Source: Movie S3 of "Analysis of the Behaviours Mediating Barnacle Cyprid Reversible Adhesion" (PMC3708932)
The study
The authors use high-speed light microscopy to film cypris larvae of the barnacle Semibalanus balanoides exploring clean polystyrene in seawater. Cyprids walk on paired antennules; the third segment of each carries a villus-covered adhesive disc. The study asks how temporary attachment and detachment work.

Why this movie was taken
It is part of the description of undisturbed exploration, here meant to cover a cyprid that remains in one spot. It is a single greyscale transmitted-light view, with no stain or fluorescent marker, through a 60x objective on an inverted microscope. The chamber wall gives a side profile; here the surface appears to be the dark vertical band at left, with the antennule entering from the right. Capture was at 500 frames per second; the caption gives about 1 s of sequence. No clock or scale bar is printed, and the playback interval is not stated. Unsure: nothing in the frames confirms the movie number, and other movies in the set show similar antennule views.

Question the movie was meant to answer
How do the antennular disc and third segment move relative to the surface, and how much of the disc touches it over time?

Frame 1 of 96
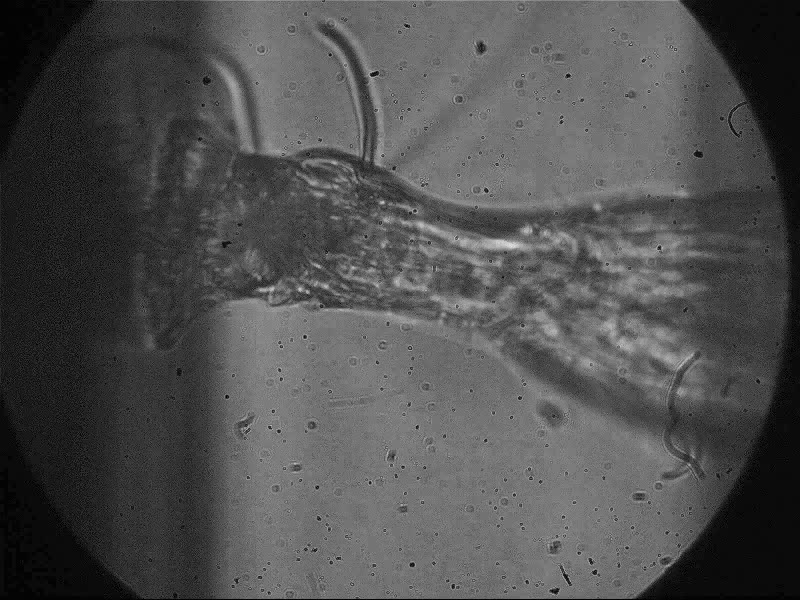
The cyprid is standing on an antennule, one of the paired limbs it uses to walk over a surface and test it before settling. The long second segment works as the leg. The lengthwise strands inside its narrowing shaft are probably muscle, running alongside the nerves and the duct that later delivers permanent cement. It ends at a joint with the short, bell-shaped third segment, which flares into the adhesive disc. From other work, the disc is covered in cuticular villi and wetted by a proteinaceous secretion from antennular glands. Together these give a tenacious but reversible hold, and muscle action can tilt or peel the disc free. The curved setae beside the distal segments are probably sensory.

The movie asks how a cyprid that stays in one spot manages that hold: whether the disc lies flat, rocks or touches only in part, and how the third segment moves above it.

At this moment the antennule is extended, and the disc is spread broadly with its face roughly parallel to the surface, consistent with attachment. The dark band at the wall hides the interface, so full contact cannot be distinguished from partial contact, and villi and secretion are not resolved. A single frame cannot show whether the limb is bearing load.

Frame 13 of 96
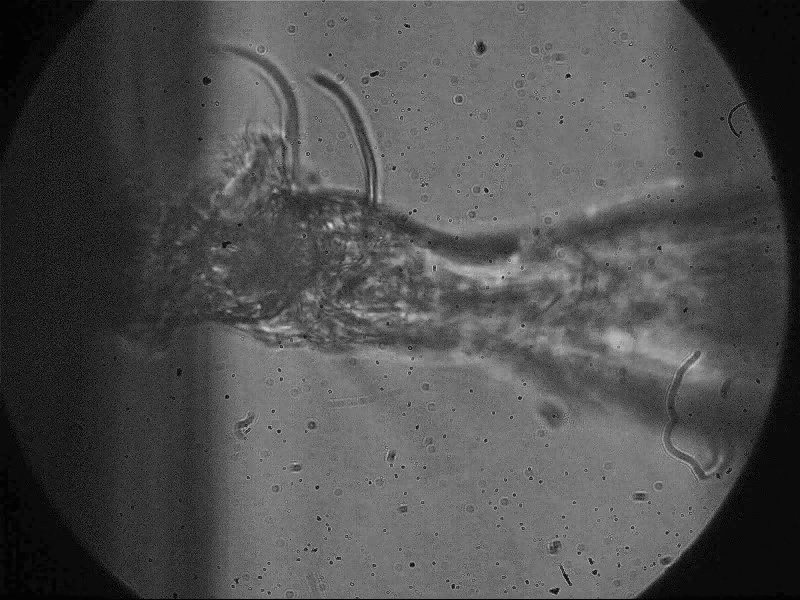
The cyprid is tilting its disc, raising the margin on the setal side while the opposite margin stays at the wall, as if the disc were hinged there. The raised margin draws steadily out of the dark band and shows a fringe of fine hairs, probably marginal villi or the cuticular skirt around the disc. Meanwhile the setal bases and distal segments swing sideways, toward the margin that stays put.

This looks like the start of peeling. In other adhesive systems, lifting one edge concentrates stress at a narrow front, so the hold fails progressively instead of all at once. Muscle pulling through the antennule probably drives it: the strands near the joint look less straight, though the limb rolling out of focus could also do that. Body movement levering the disc passively is another possibility. Contact has probably shrunk, but the interface remains hidden and full detachment is not shown.

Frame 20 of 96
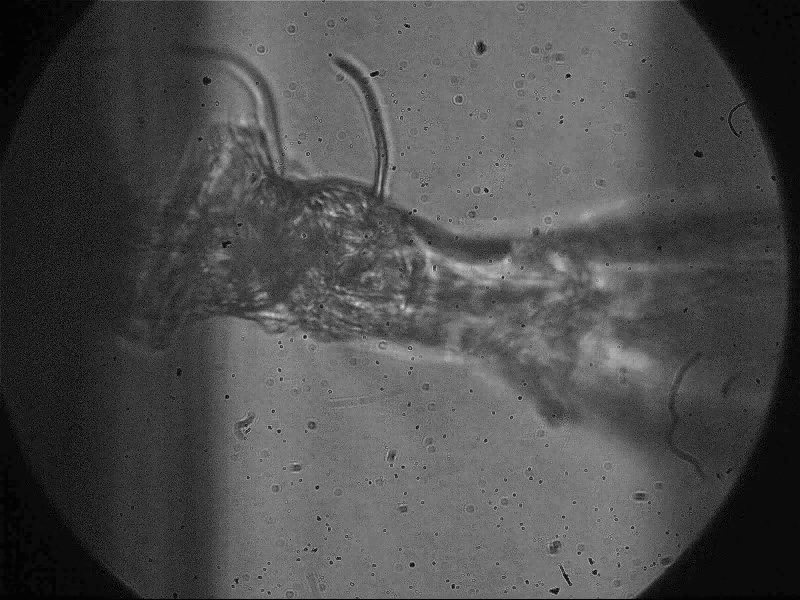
The cyprid has paused the peel and is now partly reversing it, which makes this look more like the disc rocking on one spot than a committed step. The tilt holds almost steady at first. The raised margin then swings back toward the wall, increasingly so late in the interval, while the opposite margin keeps its place as the pivot. The disc face still slants away from the surface, so contact is probably only partial. This weakens my earlier reading of the tilt as the start of detachment.

The two setae spread apart: the one nearer the disc follows the margin toward the wall, while the other leans back. The distal limb is therefore turning or deforming, not just shifting as a whole.

Meanwhile the shadow behind the limb, probably the cyprid's body, edges toward the surface and the second segment changes outline. Body load may be pressing the disc down; relaxing antennular muscle or elastic cuticle recoil could do the same.

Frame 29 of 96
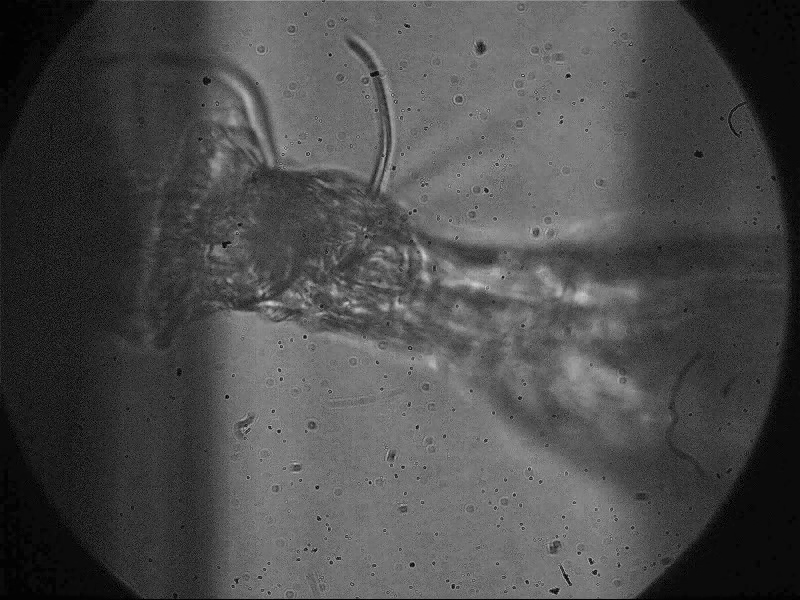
The cyprid finishes righting its disc about midway through this interval and then begins to tilt it back the other way, still on the same spot. The setal-side margin first swings on toward the wall, undoing most of the first tilt, then turns and lifts again by a degree or two, while the opposite margin stays in place as the pivot. The disc, now outlined by its fringe, is therefore rocking to and fro, not settling steadily into full contact, which supports rocking over a committed step.

The second segment swings away from the setal side, most clearly late, and the renewed lift goes with that swing, as if the limb were levering the disc. A rounded part of the third segment comes into view, and faint bristles reappear beside the setal base, perhaps fourth-segment setae. Together these suggest the antennule is rolling about its length as well as bending, probably by muscle, though a focus change could contribute.

The body shadow creeps toward the surface and then stops at about the time the righting stops. Body load pressing the disc down therefore remains possible alongside movement within the limb, but coincidence in time is not proof, and contact remains hidden.

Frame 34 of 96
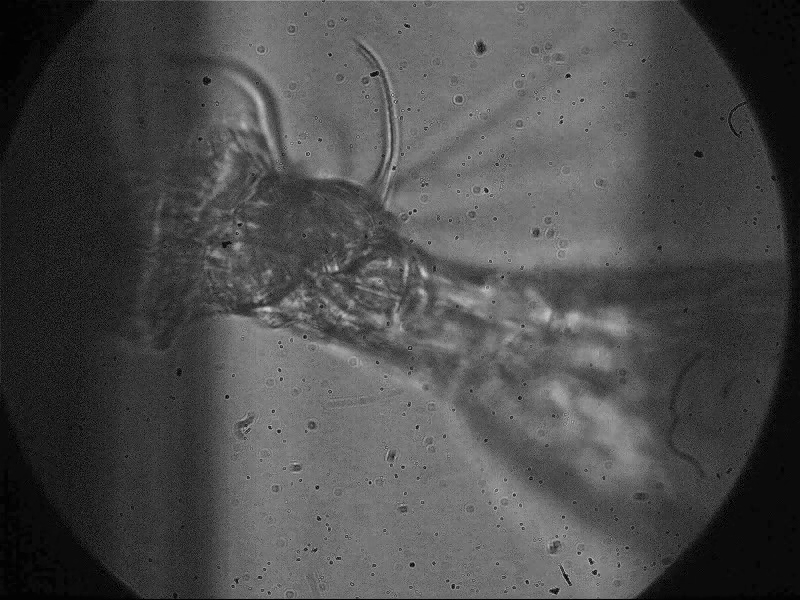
The cyprid keeps its disc on the same spot while the antennule swings and rolls above it, and the swing is slowly tilting the disc again. The margin opposite the setae stays at the wall as the pivot, while the setal-side margin lifts by about two degrees more. The second segment swings steadily further from the setal side, and the setal bases follow by a smaller amount. Part of the limb's movement therefore reaches the disc as a tilt, far short of the first one, and the limb is moving around its anchor instead of stepping.

The blurred seta emerging between the two sharp ones, and the fan of fine bristles growing clearer beside them, strengthen the case for rolling, though a focus shift could add to it. The probable joint between second and third segments also stands out more sharply. It moves less than the second segment, so it probably absorbs some of the swing and limits how far the disc is levered.

Folds show more strongly in the flared wall on the setal side, perhaps because the flexible cuticle is twisting or slackening. Antennular muscle or body movement could drive this. How much of the disc touches remains hidden.

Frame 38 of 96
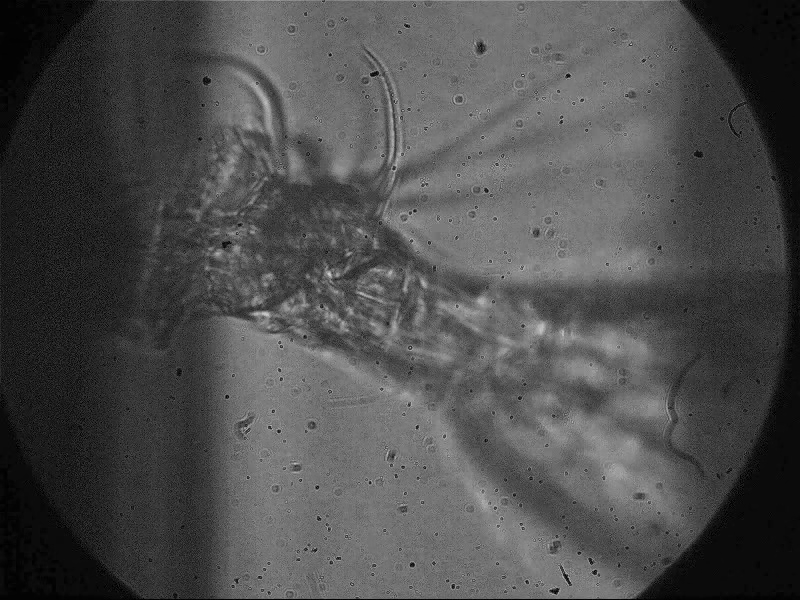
The cyprid keeps its disc anchored while the antennule goes on swinging and rolling, and its body is now drawing back. The second segment tilts further from the setal side, steadily rather than in a jerk. The setal-side margin of the disc goes on lifting slightly about the opposite margin, which holds its place, so this second, smaller tilt is still growing. The shadow that is probably the body retreats clearly, faster than it had advanced, so the antennule is more likely being swung, and perhaps pulled, than pressed onto the surface. The anchored disc would then be resisting some tension, though no force is measured here.

Small blurred projections rise between the two sharp setae, where there was only a smooth outline. They are probably parts of the fourth segment or its setal bases rolling into view. The rounded wall of the third segment also loses its smooth dome and looks more creased, consistent with flexible cuticle twisting above a fixed base, although a change of focal level could contribute. Strands in the shaft slant with the limb, but muscle shortening is not demonstrated. Contact area remains hidden.

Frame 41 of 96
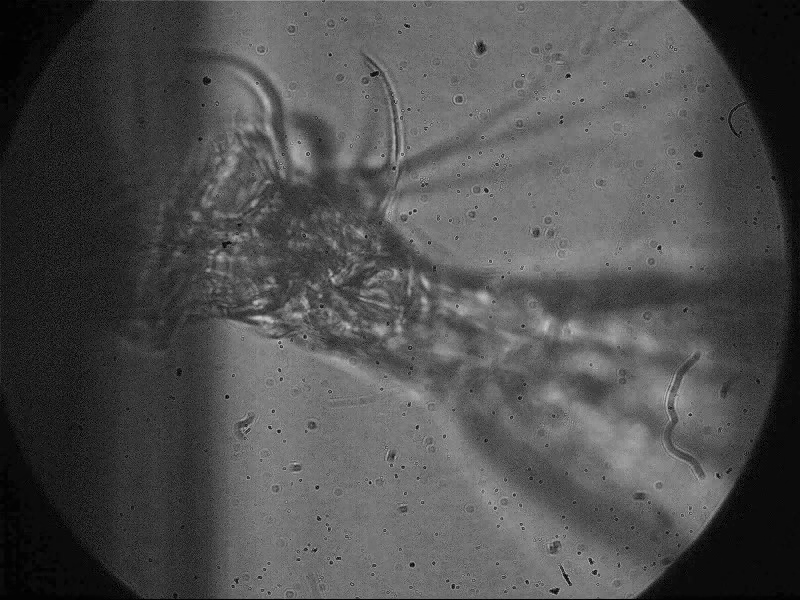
The cyprid holds its anchorage while its body keeps drawing away and the antennule continues to roll. The body shadow clears further from the setal side, and the dark edge beside the broad base of the second segment shifts away from the surface, while the disc margins and the two sharp setae hardly move. Withdrawal is thus being absorbed along the limb, probably by extension at its joints, rather than passed on as a step; the disc may be under tension, but no force is measured.

A blurred lobe between the setae grows steadily larger and darker, probably the fourth segment or its setal bases rotating into profile. The dark crease near the second-to-third segment joint breaks up into finer texture, as flexible cuticle might when refolding, though a different focal level could do the same. The disc fringe blurs slightly, so whether contact changed is unknown. The stationary curved filament near the body is not part of the limb; it stands out partly because the shadow behind it has cleared.

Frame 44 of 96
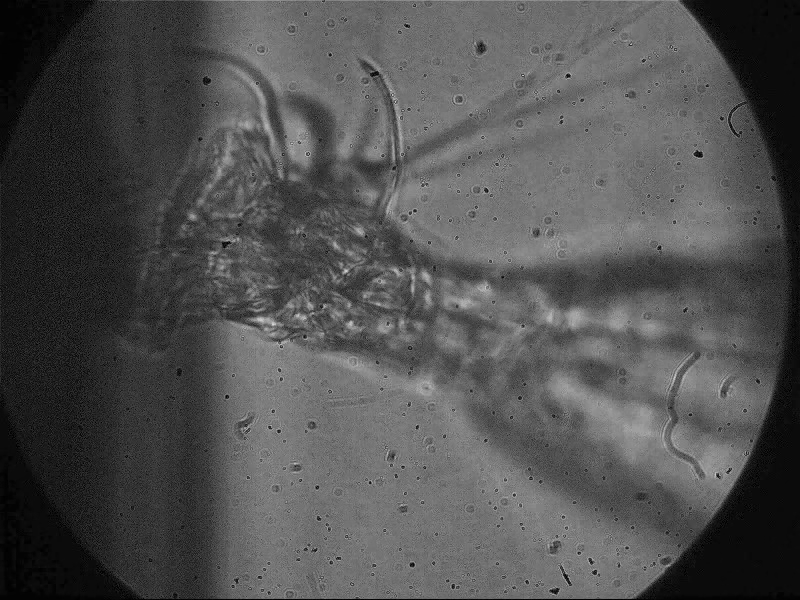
The cyprid has begun swinging the antennule back the other way while the disc stays planted, so the limb seems to sweep to and fro about its anchor. The setal-side edge of the second segment and the strands inside it shift steadily toward the setal side, most clearly near the body, whereas the disc margins and setal bases barely move. The body shadow beyond the setae clears further, suggesting the body is still moving away or aside.

The joint between the second and third segments still appears to take up this motion. Antennular muscles may drive the return swing, although body movement could carry the limb passively.

The lobe between the sharp setae now shows a curved, tapering outline, so it is more likely an out-of-focus seta than the fourth-segment body I suggested. The disc fringe is crisper again, so its earlier blurring probably reflected focus rather than loosening; contact area remains hidden.

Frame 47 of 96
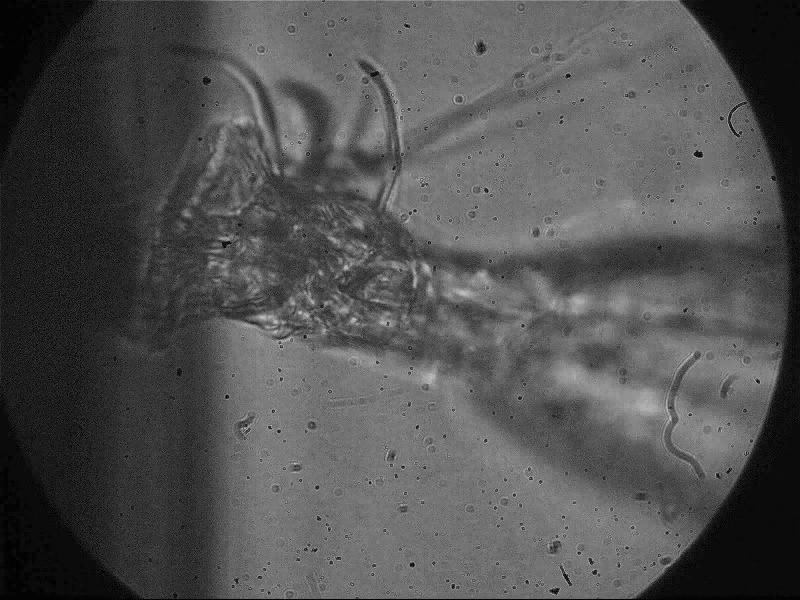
The cyprid continues the return swing of its antennule, and the disc is just beginning to right itself again on the same spot. Both edges of the second segment, and the strands inside it, shift steadily toward the setal side, which makes a true swing of the limb more likely than a change in one outline through rolling or focus. The displacement is largest near the body and small at the probable joint with the third segment, as expected if the limb pivots about its anchored end.

Some of this motion now reaches the distal limb. The setal-side margin of the disc moves a little toward the wall, by about two degrees, while the opposite margin stays in place. The seta nearest the disc and the blurred one behind it move toward the wall with it, whereas the seta farther back slides only a little sideways. The distal unit is therefore probably turning together with the disc, though individual setae may also flex.

The second tilt thus starts to reverse once the limb swings back, with no peeling. Antennular muscles or body motion could drive the swing; contact area remains hidden.

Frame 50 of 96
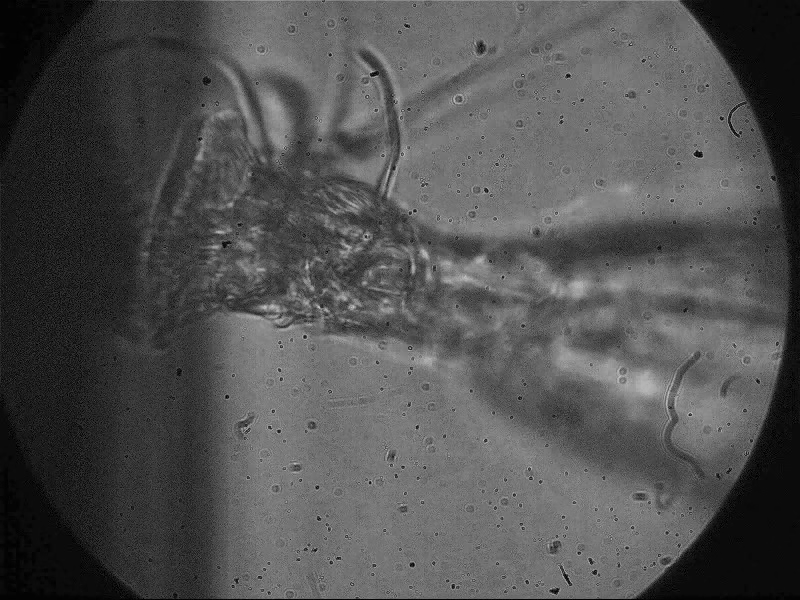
The cyprid's return swing now carries the whole distal limb with it, and the disc rights itself in a quick rock, about as fast as the first recovery. The second segment keeps moving toward the setal side, most strongly near the body. The third segment's far wall and both setal bases follow by a smaller amount, so the distal limb is turning as a unit instead of single setae flexing.

The setal-side margin of the disc swings clearly toward the wall, by some four to five degrees, while the opposite margin stays in place. This undoes most of the second tilt about the same pivot. The disc lifted on the setal side when the second segment swung away from that side, and it rights as the segment swings back, so the swing itself is probably levering the disc, with the joint between second and third segments absorbing only part of the movement. Muscle action within the antennule or passive levering by the body could both do this.

Fine ridges are clearer in the flared wall, perhaps folds in flexible cuticle, though focus may contribute. Contact may be growing on the setal side, but the interface remains hidden.

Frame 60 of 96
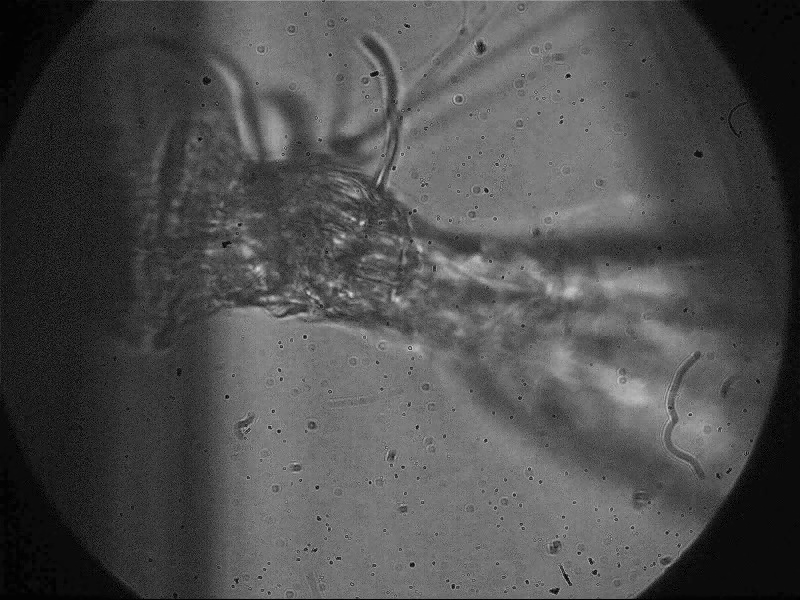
The cyprid's body is moving back toward the surface as the disc rocks flatter, ending the withdrawal seen earlier. The setal-side margin continues toward the wall while the opposite margin holds its place, leaving the disc face nearly parallel to the surface. The broad shadow, probably the body, re-enters mid-interval and advances faster late on.

The second segment reverses once more: near the body, both edges swing away from the setal side, although the rear seta and its base edge slightly the other way. The antennule is therefore bending at its joint with the third segment, not pivoting as one rigid rod.

This timing revives the idea that body load helps press the disc down. However, the disc was already righting before the shadow returned, so antennular muscle or elastic recoil probably contributes. Flattening would favour fuller contact, but the interface is still hidden, and the blurred fringe could reflect the disc rolling or leaving focus.

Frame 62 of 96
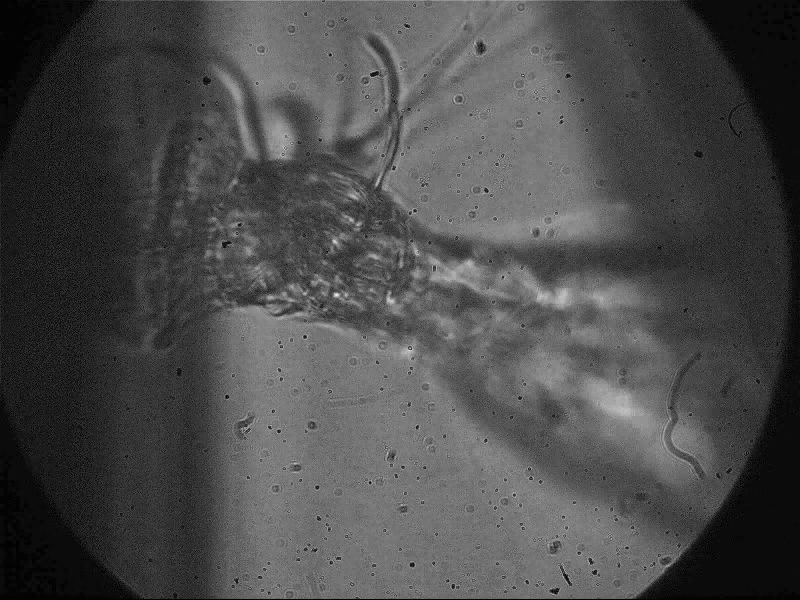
The cyprid keeps moving its body toward the surface while the antennule yields above an almost stationary disc. The body shadow advances steadily and covers more of the second segment's base. The strands within that segment shift both toward the wall and away from the setal side, most near the body and much less at the joint with the third segment. The limb is therefore probably folding at its joints as the gap between body and surface closes.

Both disc margins and the setal bases hardly move, so the flattening seen earlier has stalled even though the body is still approaching. This weakens the idea that body load was directly turning the disc, although load along the limb could still press it down without changing its angle.

The margin opposite the setae looks crisper, with its rim better defined, probably through slight rolling or a focus change. Contact area remains hidden, and nothing suggests release.

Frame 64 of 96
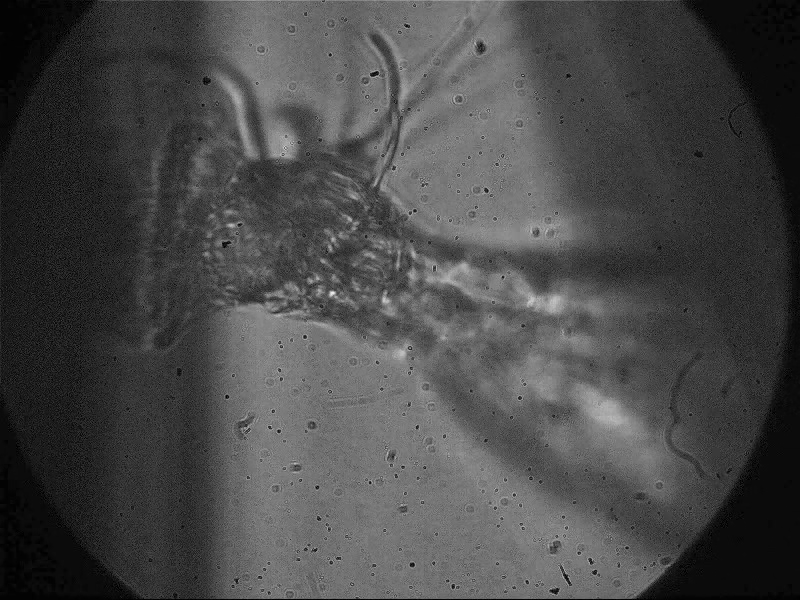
The cyprid keeps bringing its body toward the surface, and the antennule is now probably being squeezed slightly between body and anchor. The body shadow advances steadily over the second segment's base, while the bright strands inside that segment shift toward the wall and further from the setal side. The joint with the third segment also creeps a little toward the wall on the side opposite the setae, although the disc margin below it stays put. The third segment is therefore probably giving slightly as well as the joint, and its flexible wall shows finer creasing there, though rolling or focus could add to this.

The setal-side margin of the disc seems to edge slightly closer to the wall, so righting may be creeping on rather than fully stalled, as I suggested last time. That would fit gentle body load or antennular muscle, but the change is small. The hidden interface still leaves contact area unknown.

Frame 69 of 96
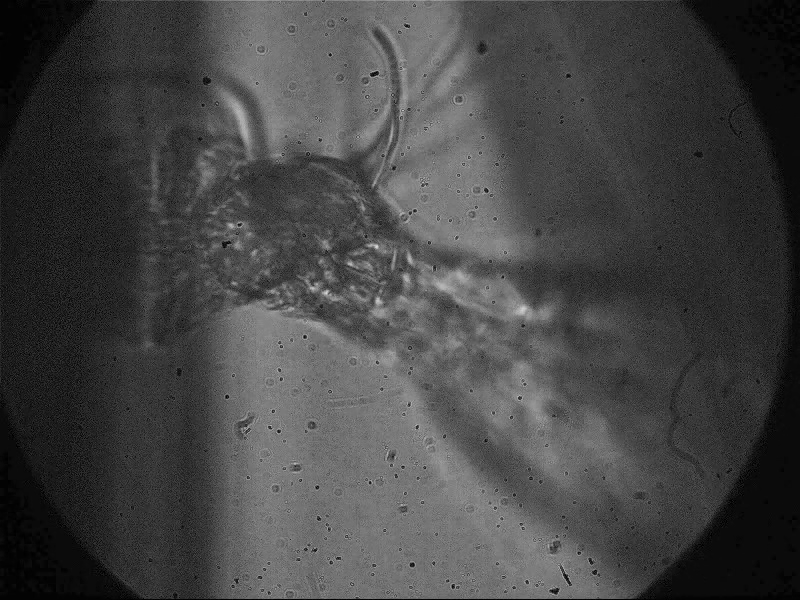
The cyprid is rolling its distal antennule back as its body continues toward the surface, so the movement is now partly a twist about the planted disc. The blurred seta that rose between the two sharp ones sinks steadily behind the third segment, whose wall regains the smooth dome seen before it creased. This reversal supports real rolling over focus drift, and suggests that the flexible cuticle unfolds as the twist is undone, by muscle or elastic recoil.

The body shadow advances without pause, and the second segment's strands and far edge shift toward the wall, most near the body, while the sharp setal bases barely move. The joint and soft third segment therefore still seem to take up the approach.

The disc stays on its spot with its face close to parallel to the wall, and its setal-side margin may have edged closer. The opposite rim blurs again, probably through rolling, so fuller contact is plausible but remains hidden.

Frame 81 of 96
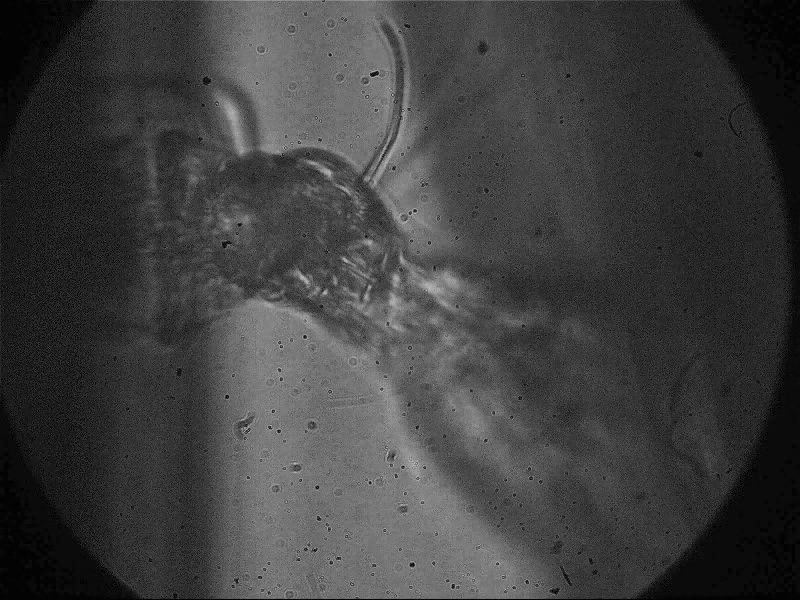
The cyprid goes on closing the gap between its body and the surface, but the approach is running down, and the disc is starting to shift its weight toward its setal side. The body shadow advances quickly at first and then only creeps as it nears the rear seta. The second segment's far edge moves with it early on and then nearly stops, while the bend at the probable joint with the third segment sharpens, so the joint is taking up most of the approach, probably by muscle flexion, passive yielding or both.

The third segment shares a little of this motion. Its setal-side wall bulges into a rounder dome with a second smooth contour, and the bases of both sharp setae edge toward the wall. The blurred seta has gone from view, supporting continued rolling; slight compression of the soft cuticle is also possible.

The disc face has turned the last few degrees to lie almost exactly parallel to the wall: its setal-side margin creeps closer while the rim opposite the setae draws slightly away and grows fainter. Roll or defocus could contribute, but a small lift of that rim is beginning to look likely. If so, it starts while the body is still approaching, so withdrawal cannot be what started it. Whether the approach improves contact remains unknown.

